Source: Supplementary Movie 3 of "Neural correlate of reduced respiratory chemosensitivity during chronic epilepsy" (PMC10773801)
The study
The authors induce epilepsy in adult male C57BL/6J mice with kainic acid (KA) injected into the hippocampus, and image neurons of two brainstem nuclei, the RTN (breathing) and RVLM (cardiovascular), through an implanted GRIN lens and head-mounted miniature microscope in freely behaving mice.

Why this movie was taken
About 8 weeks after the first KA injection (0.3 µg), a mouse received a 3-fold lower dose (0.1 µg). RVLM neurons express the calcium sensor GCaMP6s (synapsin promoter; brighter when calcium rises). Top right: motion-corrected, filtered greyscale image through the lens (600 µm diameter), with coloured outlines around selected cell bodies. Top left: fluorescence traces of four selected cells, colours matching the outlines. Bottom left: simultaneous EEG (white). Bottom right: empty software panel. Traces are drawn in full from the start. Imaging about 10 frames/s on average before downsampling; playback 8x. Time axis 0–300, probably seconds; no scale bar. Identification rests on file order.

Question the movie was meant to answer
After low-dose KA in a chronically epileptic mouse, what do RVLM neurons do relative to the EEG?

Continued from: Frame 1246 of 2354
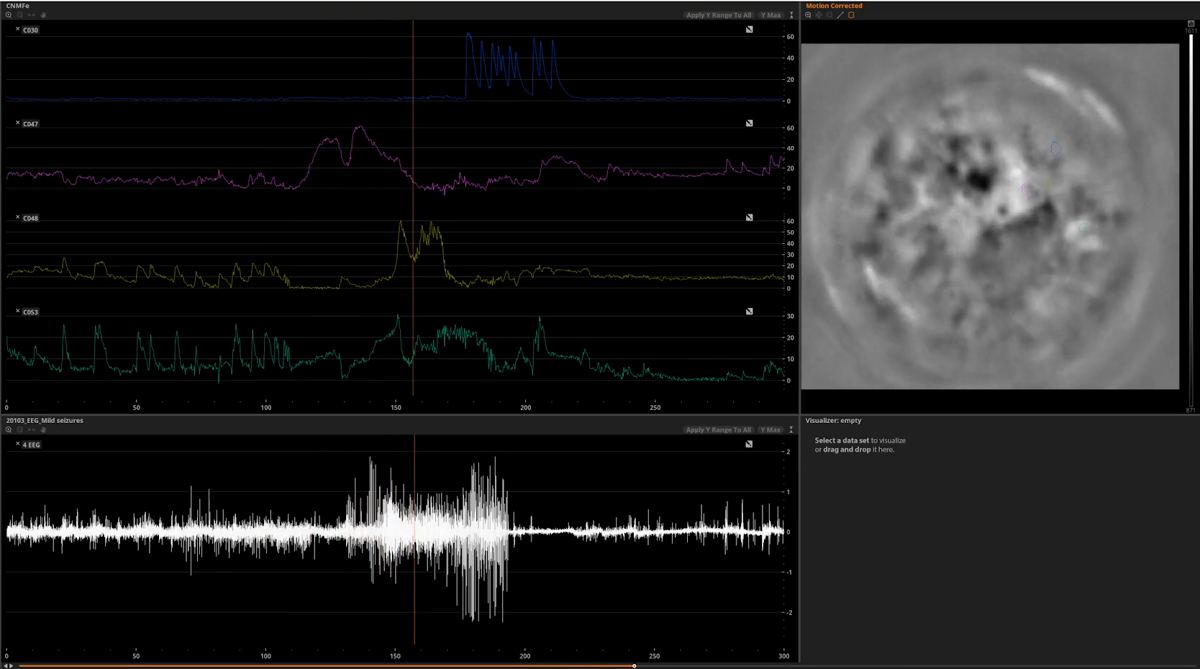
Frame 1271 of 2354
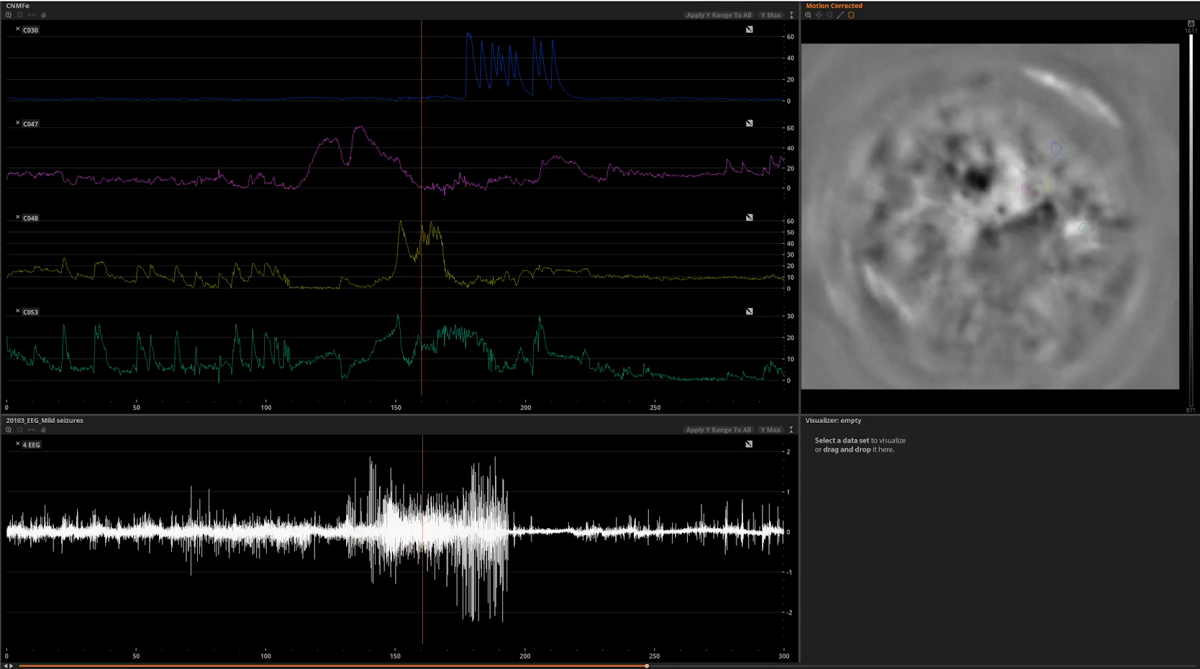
C048's signal turns upward again within the same seizure, once more together with a shift of the tissue. It stops falling near 157 and reaches about 50 by 160, with a slightly stronger glow at its outline. GCaMP6s decay can only lower a signal, so either the cell fires again or its surroundings have moved. The displacement seen at the first surge returns over exactly these seconds, which makes movement the simpler explanation for most of the rise. Renewed firing after a pause remains possible.

C053 also regains signal, peaking near 159, as the bright patch concentrates around its outline. The two traces rise together again, as they did with each pre-seizure shift, so neither the earlier divergence nor this reunion reveals how the cells are wired.

C047 remains near its floor and C030, the uppermost trace, stays at baseline. The tissue-wide brightening has stopped growing, and the EEG discharge stays dense with no obvious change at C048's restart.

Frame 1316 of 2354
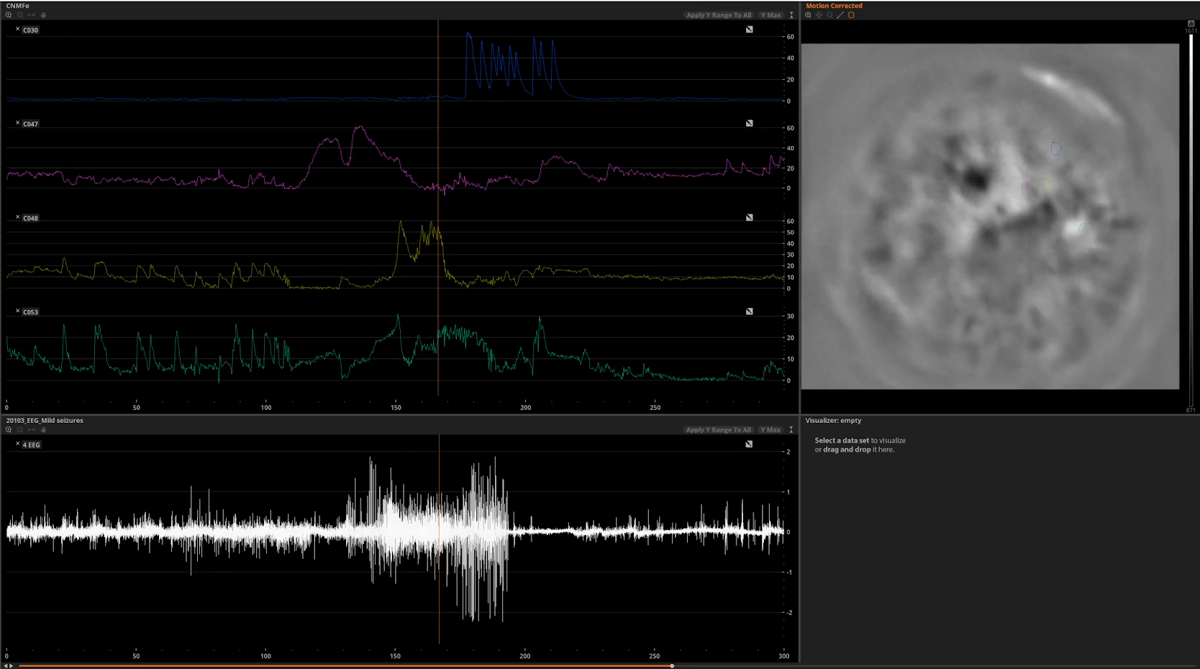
C048's signal stays high while the tissue remains displaced, and the wider RVLM begins to lose brightness although the EEG seizure continues. From about 160 to 166.5 C048 reaches 50–60 in several peaks separated by partial dips, with a compact glow inside its outline. Clustered firing on a persistent depolarisation would look like this, but the displacement stays at its maximum for the same seconds and could hold much of the signal up. The level therefore cannot be used to judge fatigue or indicator saturation.

Field-wide contrast falls by about a quarter from its maximum near 157, so population calcium appears to pass its peak in mid-seizure. Weakening drive, adaptation or recruitment of inhibition could each lower it.

C053 sits at an intermediate level without matching C048's peaks, then steps up at the very end of the interval. C047 remains at its floor and C030 at baseline. The EEG continues at a somewhat lower amplitude than before, so neither C048's signal nor tissue brightness simply tracks EEG amplitude.

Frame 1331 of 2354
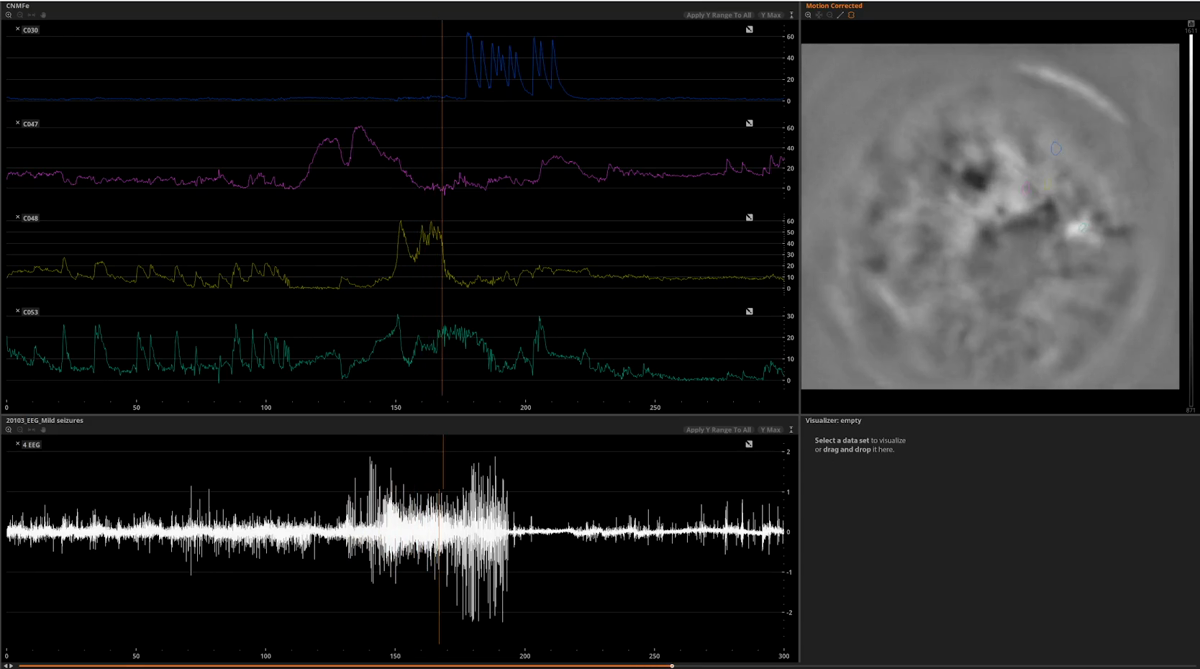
The tissue shifts back toward its earlier position, and C048's signal collapses with it while the EEG seizure continues. From about 167 C048 turns from its last peak into a steep fall, and the glow at its outline fades. The lens rim changes shape more in this refresh than at any other time so far, and the shift that accompanied C048's surge is relaxing. Loss of the displaced cell or bright tissue from the outline is therefore the simplest explanation. Cessation of spiking through inhibition, loss of drive or depolarisation block is possible but not shown.

C053 had stepped up from about 14 to 22 by 167, just before C048's fall, and now holds that level with bright tissue across its outline. The two changes are not simultaneous and both lie within a period of changing tissue shape, so they do not demonstrate antagonistic drive.

C047 stays near its floor and C030 at baseline. The EEG remains dense with no obvious landmark at the switch.

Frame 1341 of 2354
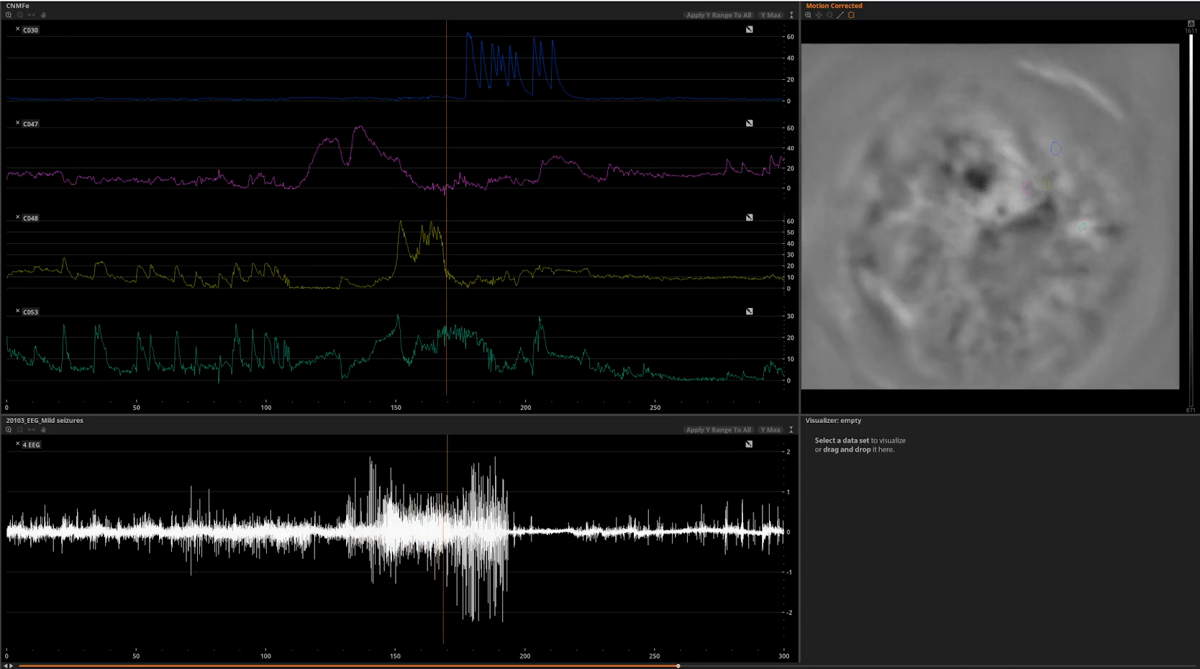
C048's high signal has ended together with the tissue displacement, while the EEG seizure carries on. Between about 168 and 170 it drops to roughly its usual level between pre-seizure transients, halving in under a second, and dark tissue replaces the glow at its outline. So sharp a fall is easier to explain by tissue moving away than by slow GCaMP6s decay after spiking stops. C048's two surges thus began, paused and ended with shifts of the field, and its part in the seizure remains unproven.

C053 holds its raised trace although the bright patch around it shrinks and dims. Some continued firing is possible, but the surroundings have changed too much for this level to be secure, and the pair gives no firm sign of opposed drive.

Across the field, brightness keeps falling from its mid-seizure maximum. C047 remains at its floor and C030 at baseline. The EEG stays dense at moderate amplitude, so RVLM population calcium is declining while the discharge continues.

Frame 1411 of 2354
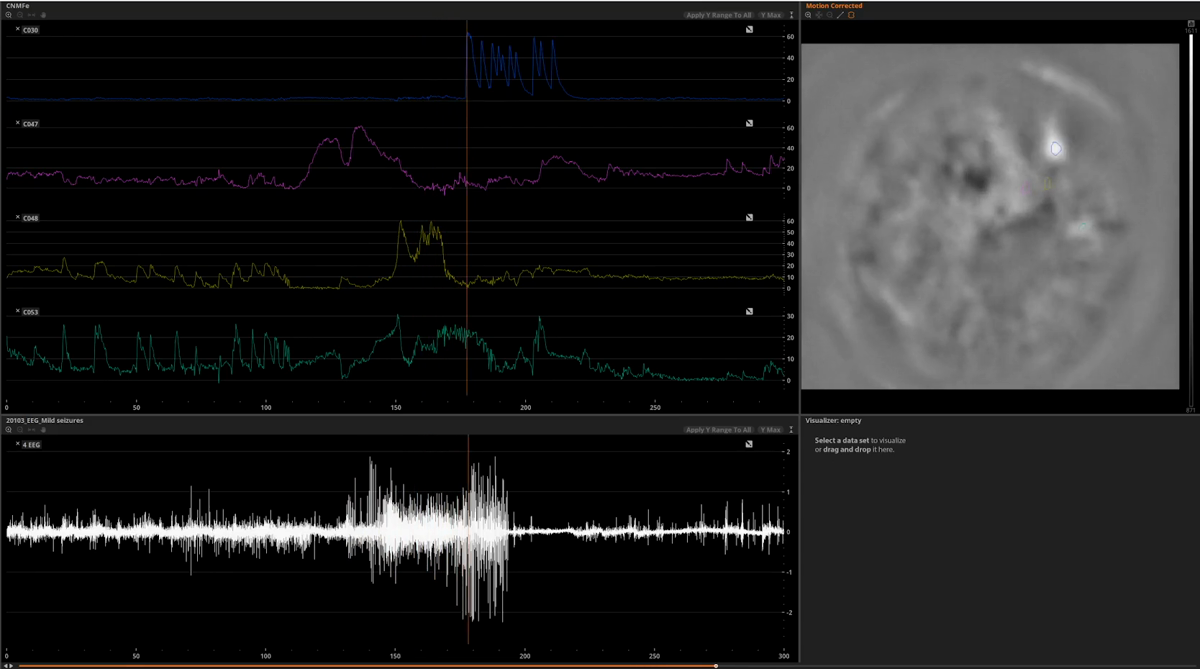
C030, silent until now, ignites abruptly as the EEG enters its highest-amplitude phase. From about 170 to 177 it stays at baseline. Then, within about 1 s, its calcium jumps to above 60 and a brilliant teardrop of GCaMP6s signal fills and extends beyond its outline. The tail may be a proximal dendrite or scattered light. The rest of the field barely changes during the jump, with no sign of displaced tissue, so this is intense spiking.

Recruitment comes about 46 s after EEG onset and some 3 s after the first very large negative deflections near 174. This is the clearest match so far between a cell's onset and an EEG transition. Strengthening or spreading seizure output may finally have pushed C030 past threshold, although sudden disinhibition or an autonomic reflex input could do the same.

Field-wide brightness has meanwhile fallen close to its level at EEG onset, so C030 joins as the wider signal wanes. C053 keeps its raised trace, C048 sinks to its floor and C047 remains low, apart from a brief bump near 175.

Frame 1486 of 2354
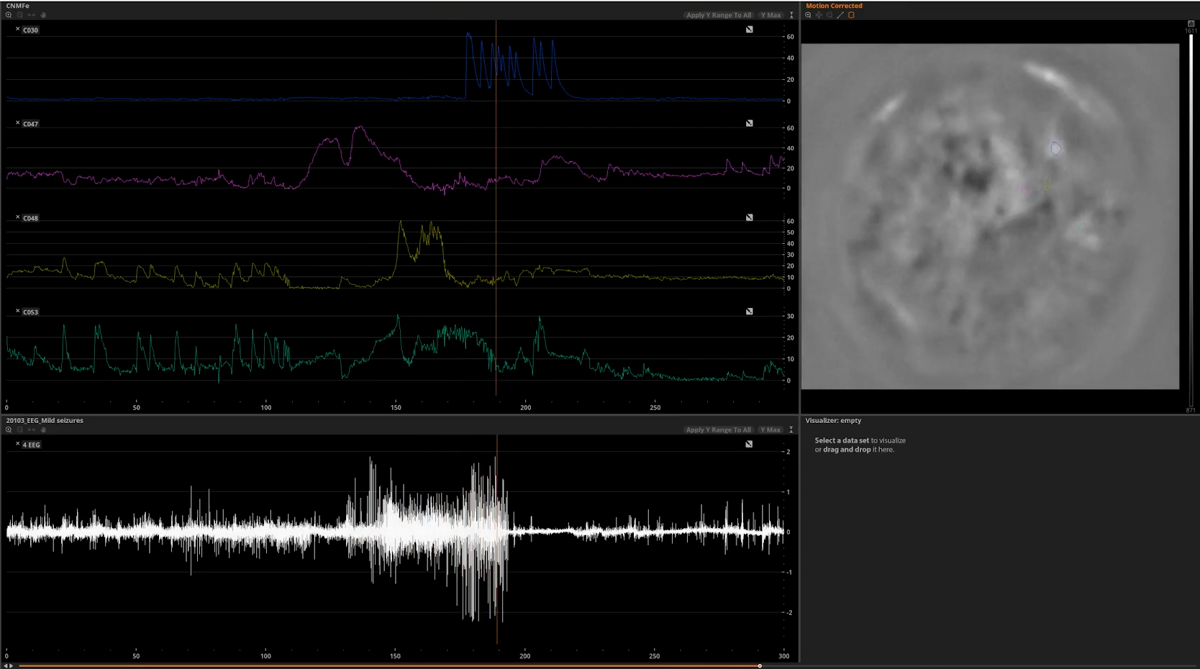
C030 now fires in repeated bursts through the largest EEG deflections, instead of holding one sustained discharge. After its first peak near 178, its calcium falls steeply and the teardrop fades almost completely by about 182. The cell reignites near 183 and again near 187, and has faded by half at 189. Each return needs fresh spiking, so the pauses are not lasting depolarisation block. Seizure drive interrupted by afterhyperpolarisation or recurrent inhibition would fit, as would input arriving in waves. The spacing of roughly 4–5 s is too slow to match individual EEG spikes. The soma brightens and fades in place, so displacement is a poor explanation.

C053 meanwhile loses most of its raised signal, but the tissue shifts around 185–188, so part of this loss may be displacement. C047 creeps up slightly and C048 stays low. Field-wide brightness continues to fall to about its pre-seizure level. The highest-amplitude EEG phase therefore coincides with strong bursting in C030 and a fading population signal, not with uniform RVLM excitation.

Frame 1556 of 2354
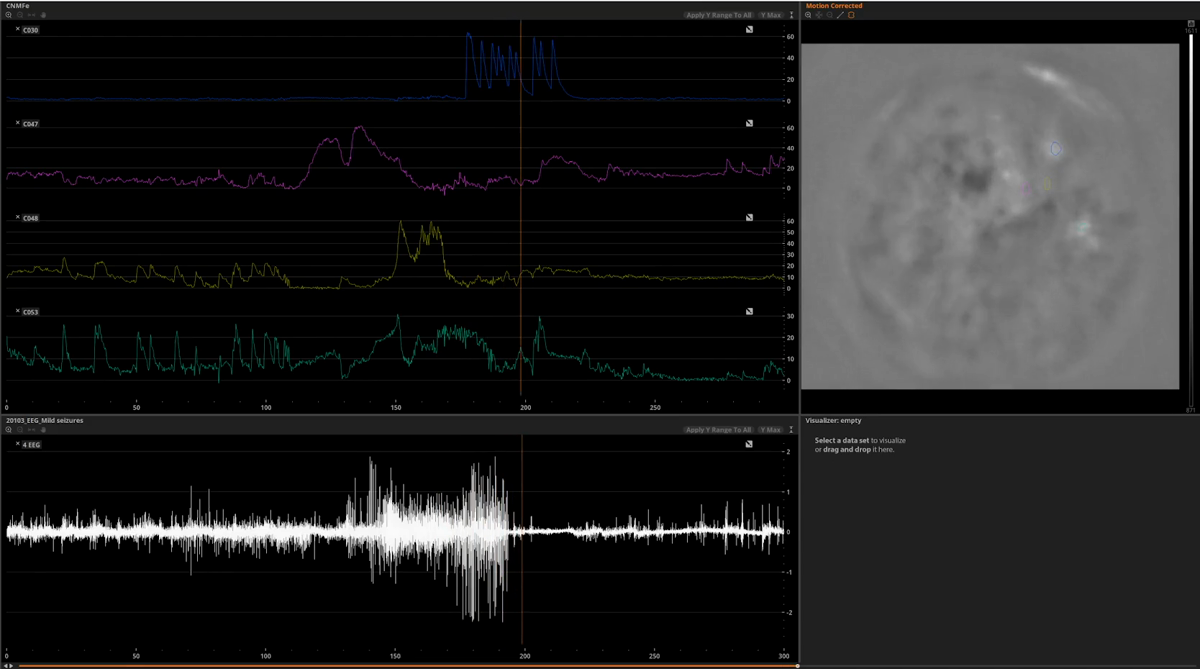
C030 keeps bursting after the EEG seizure has ended, so the two have uncoupled. Its bursts first come faster, with peaks near 190, 191, 194 and 197, some 2–3 s apart rather than 4–5. The large discharges stop abruptly near 193, leaving an almost flat EEG that suggests postictal cortical suppression, yet the last two of these bursts follow. The teardrop is dim around 194, brilliant again by 197, and fading sharply by 198.5. It brightens in place while the rest of the field barely changes, so it reflects fresh spiking. C030's bursts therefore do not require ongoing discharge at the EEG electrode. Seizure activity persisting in deep structures, self-sustaining brainstem bursting, or reflex drive from altered blood gases or blood pressure could maintain them; no breathing or pressure record separates these.

C053 rises near 198 with a compact spot at its outline, but the tissue shifts again then, so this is weak evidence of firing. Field-wide brightness sinks below its pre-seizure level. C048 shows only slight bumps, and C047 stays low. Postictal suppression therefore does not silence C030.

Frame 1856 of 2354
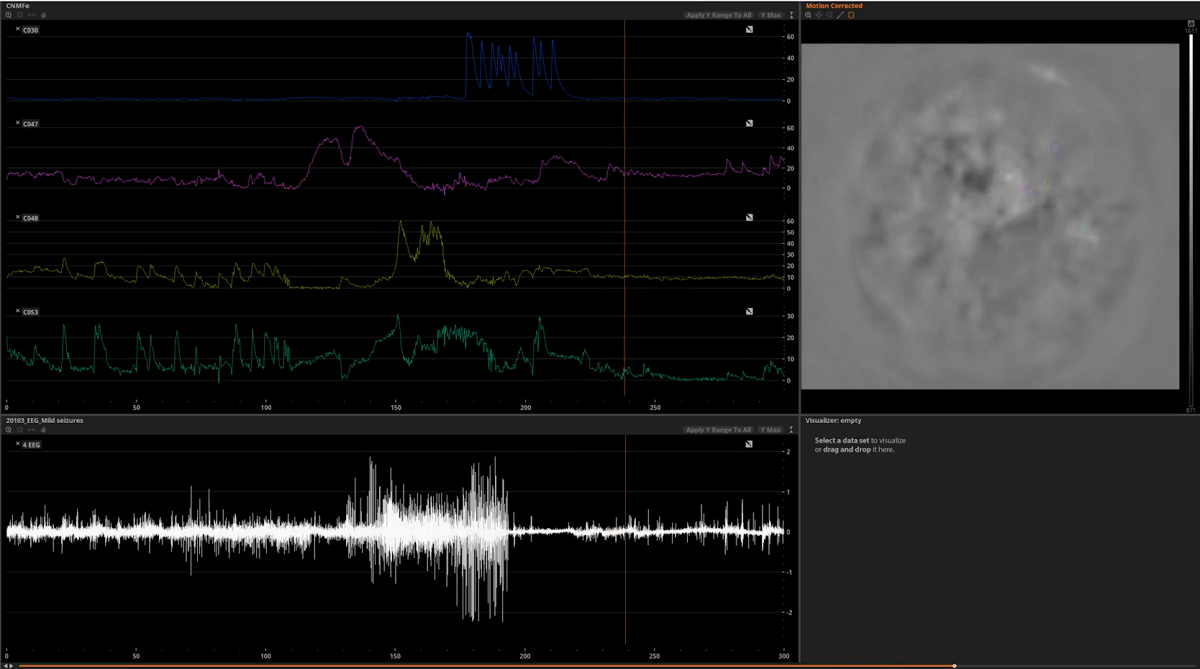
The RVLM passes through a brief postictal phase of renewed firing, then mostly quiets while the EEG stays low. C030 fires a last cluster of bursts near 204, 206 and 210.5, some 17 s after the large discharge stopped. It then decays to baseline by about 220 and its outline goes dark. At its brightest, the tail is a thin, curved extension from the soma, which favours a calcium-filled neurite over scattered light.

C047 gains a broader elevation from about 205, peaking near 32 around 212 and ending by 229, then rises again to about 24 near 232. Both are patches that brighten at its outline without displacement, so they probably reflect firing, though nearby neuropil may contribute. Recovery-related or autonomic input, perhaps from changing blood gases or pressure, could drive it; C1 neurons in this region are known to sense hypoxia (PMC4354460).

C053's peak near 206, and the joint step down of C053 and C048 near 225, coincide with tissue shifts and say little about firing. Field-wide brightness stays below its pre-seizure level, which suggests depressed population activity.

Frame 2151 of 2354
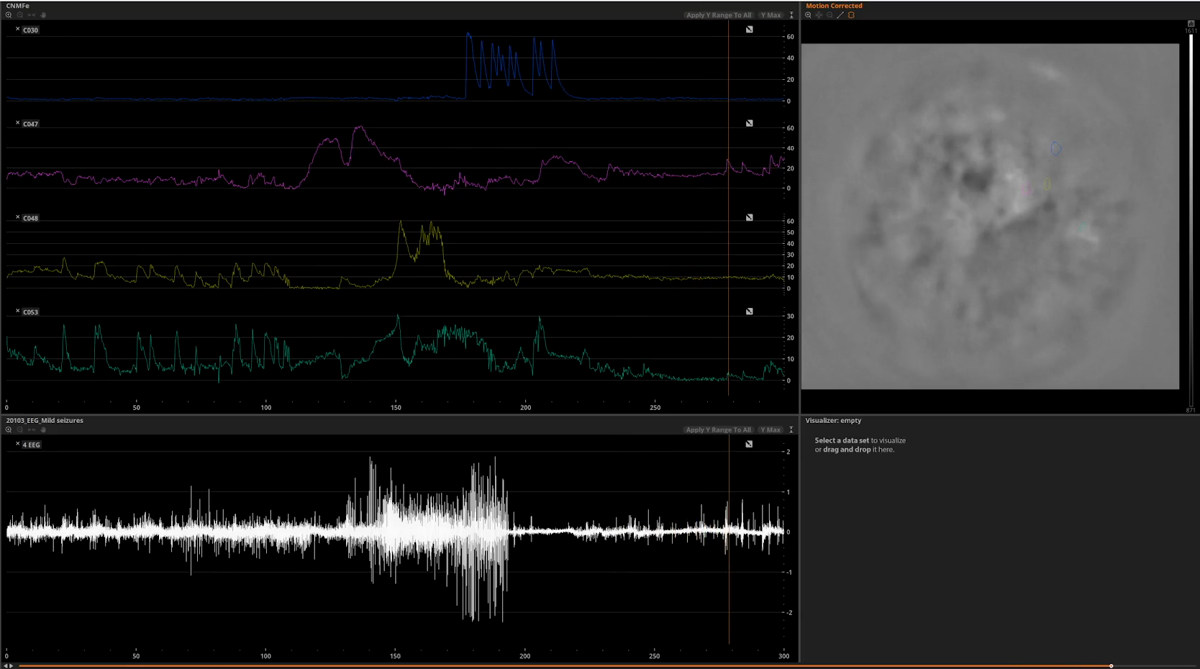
The RVLM sits in a long postictal lull, which begins to break only at the end of the interval. C053 makes a few small, ragged bumps up to about 248, then stays near zero for about 20 s. C047 settles slowly from about 17 to 12 units and C048 is nearly flat, while C030 remains at baseline. The tissue is also fairly still, and field-wide brightness remains below its pre-seizure level, so reduced population activity and an inactive mouse are both plausible. The shared C048 and C053 transients seen before the seizure have not returned, as expected if they depended on movement.

Near 278 C047 jumps by roughly 15 units, C053 rises by only 2, and C048 does not respond. Tissue brightens broadly with C047 at its centre, without the edges that mark displacement, so activity in C047 or its surrounding neuropil is likely. The EEG shows a larger deflection at about the same time, but a similar one near 267 had no calcium counterpart, so the link is uncertain. C030 shows no sign of being recruited again.

